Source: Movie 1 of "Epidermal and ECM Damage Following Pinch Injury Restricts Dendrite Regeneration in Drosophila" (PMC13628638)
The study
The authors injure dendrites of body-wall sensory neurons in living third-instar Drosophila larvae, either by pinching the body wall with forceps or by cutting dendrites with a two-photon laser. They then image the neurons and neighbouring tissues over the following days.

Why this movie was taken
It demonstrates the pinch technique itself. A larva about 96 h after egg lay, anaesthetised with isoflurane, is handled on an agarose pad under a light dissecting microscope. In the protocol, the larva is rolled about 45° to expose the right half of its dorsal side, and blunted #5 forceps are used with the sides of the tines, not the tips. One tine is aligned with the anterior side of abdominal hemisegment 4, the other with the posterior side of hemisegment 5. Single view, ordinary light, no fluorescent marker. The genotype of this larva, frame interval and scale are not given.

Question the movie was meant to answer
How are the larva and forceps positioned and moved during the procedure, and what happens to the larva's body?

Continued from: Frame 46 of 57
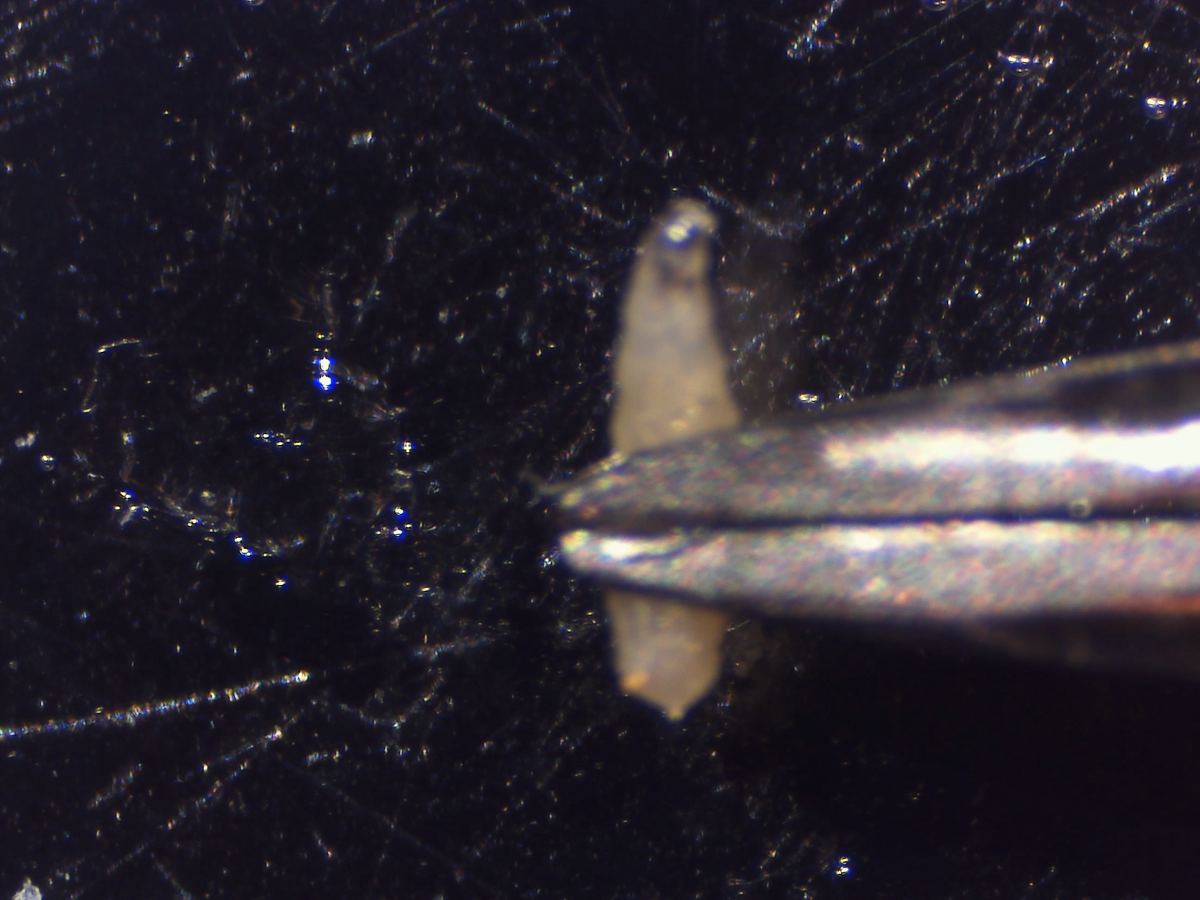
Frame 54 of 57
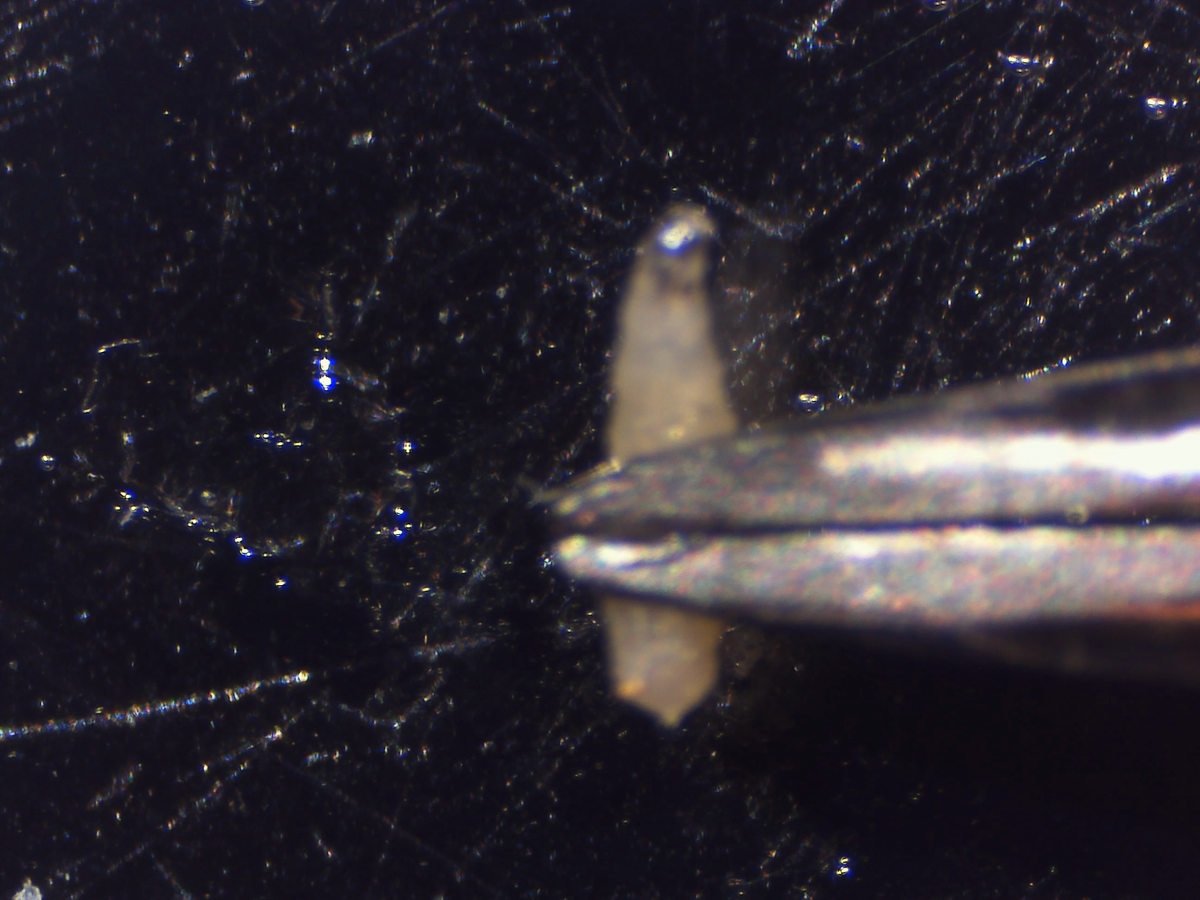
The pinch is still held, and the larva shows no visible change in its response: the tines stay shut, neither closing further nor releasing. The whole body makes only a very slight rearward and sideways shift with the forceps, with head and tail moving together and the exposed front and rear keeping their length and taper. The glint on the head tip broadens, probably because of a small tilt or focus change rather than mouthpart movement.

The steady shape suggests that haemolymph has finished redistributing and that muscle tone is not rising. In awake larvae, strong pressure on the body wall activates nociceptive da neurons and evokes bending or rolling. The absence of both here fits isoflurane suppression, although the clamp itself would also restrict rolling.

Continued pressure probably keeps deforming the epidermis and dendrites in the fold. How much of the damage comes from this hold rather than the initial closure cannot be judged, and no leak is visible outside the tines.

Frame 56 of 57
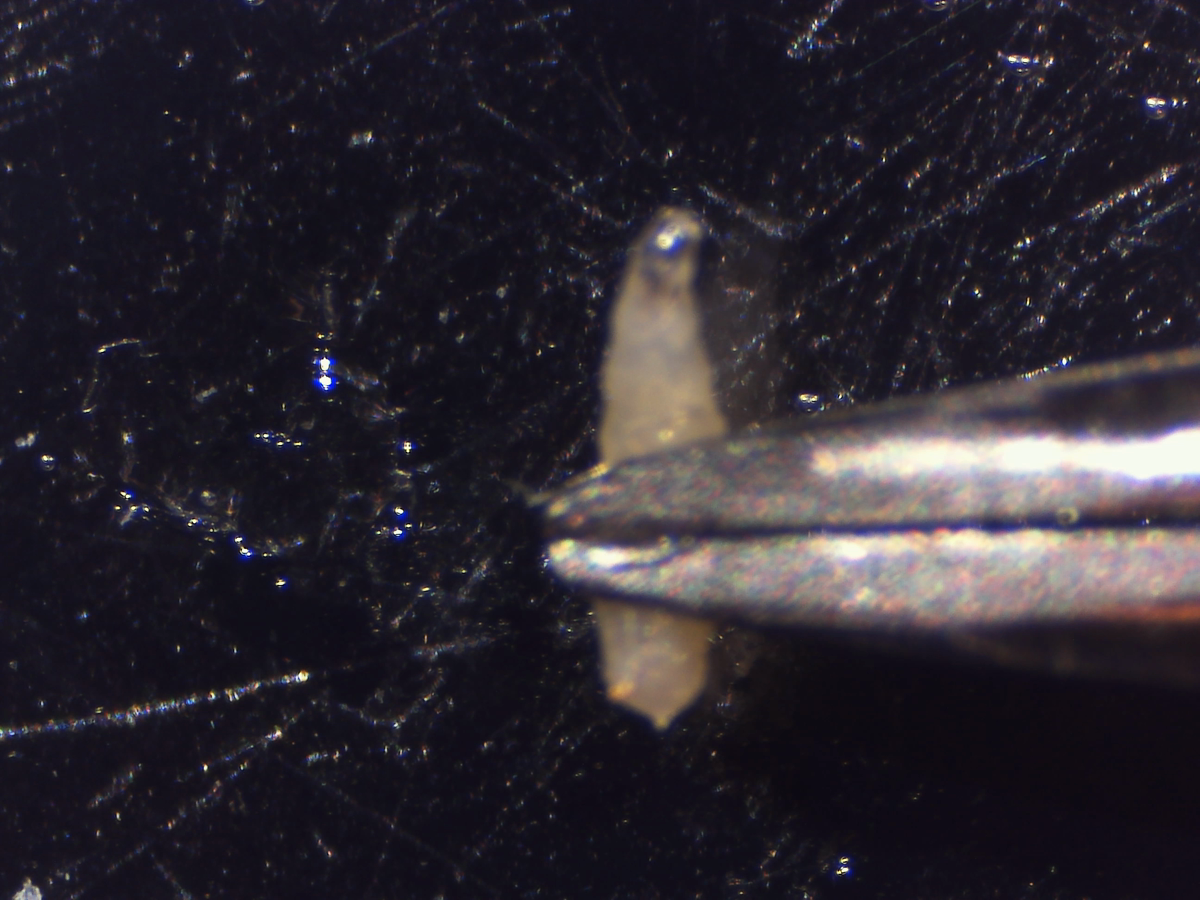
The pinch is still held, and the larva shows no clear active response. The whole animal is carried sideways farther than in the preceding hold, by somewhat under a tenth of its width. Head, trunk and tail move with the shut tines by nearly the same amount, and the exposed front and rear keep their lengths. The clamped fold therefore still holds the body firmly, keeping its epidermis, dendrites and perhaps muscle compressed, and the whole body follows with little drag from the pad.

The head's broad glint narrows again while the dark marks behind it move with the rest of the body. This reversal supports tilt or focus as the cause of the earlier broadening, rather than movement of the mouthparts. The front's flanks look slightly more scalloped, probably because segmental folds are in better focus, since the front does not shorten as it would in a strong longitudinal contraction.

No leak is visible outside the tines. With the fold still clamped, neither its recoil nor any wound can yet be judged.

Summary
The larva is a flexible, haemolymph-filled tube whose dendrites lie between epidermis and muscle, so pressing the body wall loads these layers together and shifts fluid along the body. No time scale is given, so times are frame numbers; many frames repeat, leaving about 23 distinct pictures, so brief twitches could be missed. At frame 1 the larva lies straight between open tines. By frames 9–16 the body is pressed: the trunk widens and the front broadens and extends slightly, consistent with displaced haemolymph. The tines close from about frame 21–24 and are nearly shut by frame 31. The trapped trunk bulges and is gathered into a fold that wells over the posterior tine, while the front draws back and the rear rounds out. By frame 39 the pinch is shut, both ends are slimmer and the front has re-extended. The clamp then holds through frame 56, with the larva carried almost rigidly and probably partly lifted. Dendrite and epidermal damage is likely but cannot be seen; in earlier work such pinches broke the epidermis under intact cuticle (PMC6352908).

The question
Largely answered for position and movement. The sides of both tines lie across the full visible width of the trunk, one nearer the head and one nearer the tail (frame 1). The larva is rolled: the tracheal trunk visible from frame 9 lies well toward one flank, as expected if the opposite dorsal side faces up, though the angle cannot be measured exactly. The tines press first (9–16), then close along the body axis (21–31) and hold (39–56). The body bulges, gathers between the tines, shortens by about a fifth (31), regains about half of that, and moves with the forceps. No struggling, rolling away, tear or leak is visible outside the tines. The movie does not resolve the A4–A5 borders, measure force, or reveal how deep the pinched tissue extends. No release is seen through frame 56, so recoil and the wound itself remain unknown.

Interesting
1. The free front and rear are each about a fifth to a quarter longer in the hold (46, 56) than at frame 1. Body wall may have slipped out from under the tines, so the injured zone could be smaller than the span first enclosed; stretch or tilt could also explain it. Moderate confidence. Test: mark segment borders fluorescently, film from the side, and map the damage.

2. The head draws back during closure and later re-extends. This may be passive dragging and recoil, or muscle contraction persisting under isoflurane. Low confidence in contraction. Test: image muscle calcium, and pinch larvae with silenced motor neurons.

3. Shape changes reach both ends of the body, and the paper's close-up movie also shows the body ballooning on both sides of the tines, suggesting that pressure spreads well beyond the pinch. Distant neurons might be mechanically loaded, so uninjured segments of the same larva may be imperfect controls. Moderate confidence in the spread, low in any neural effect. Test: image calcium and dendrites in distant segments, against anaesthetised, unpinched larvae.

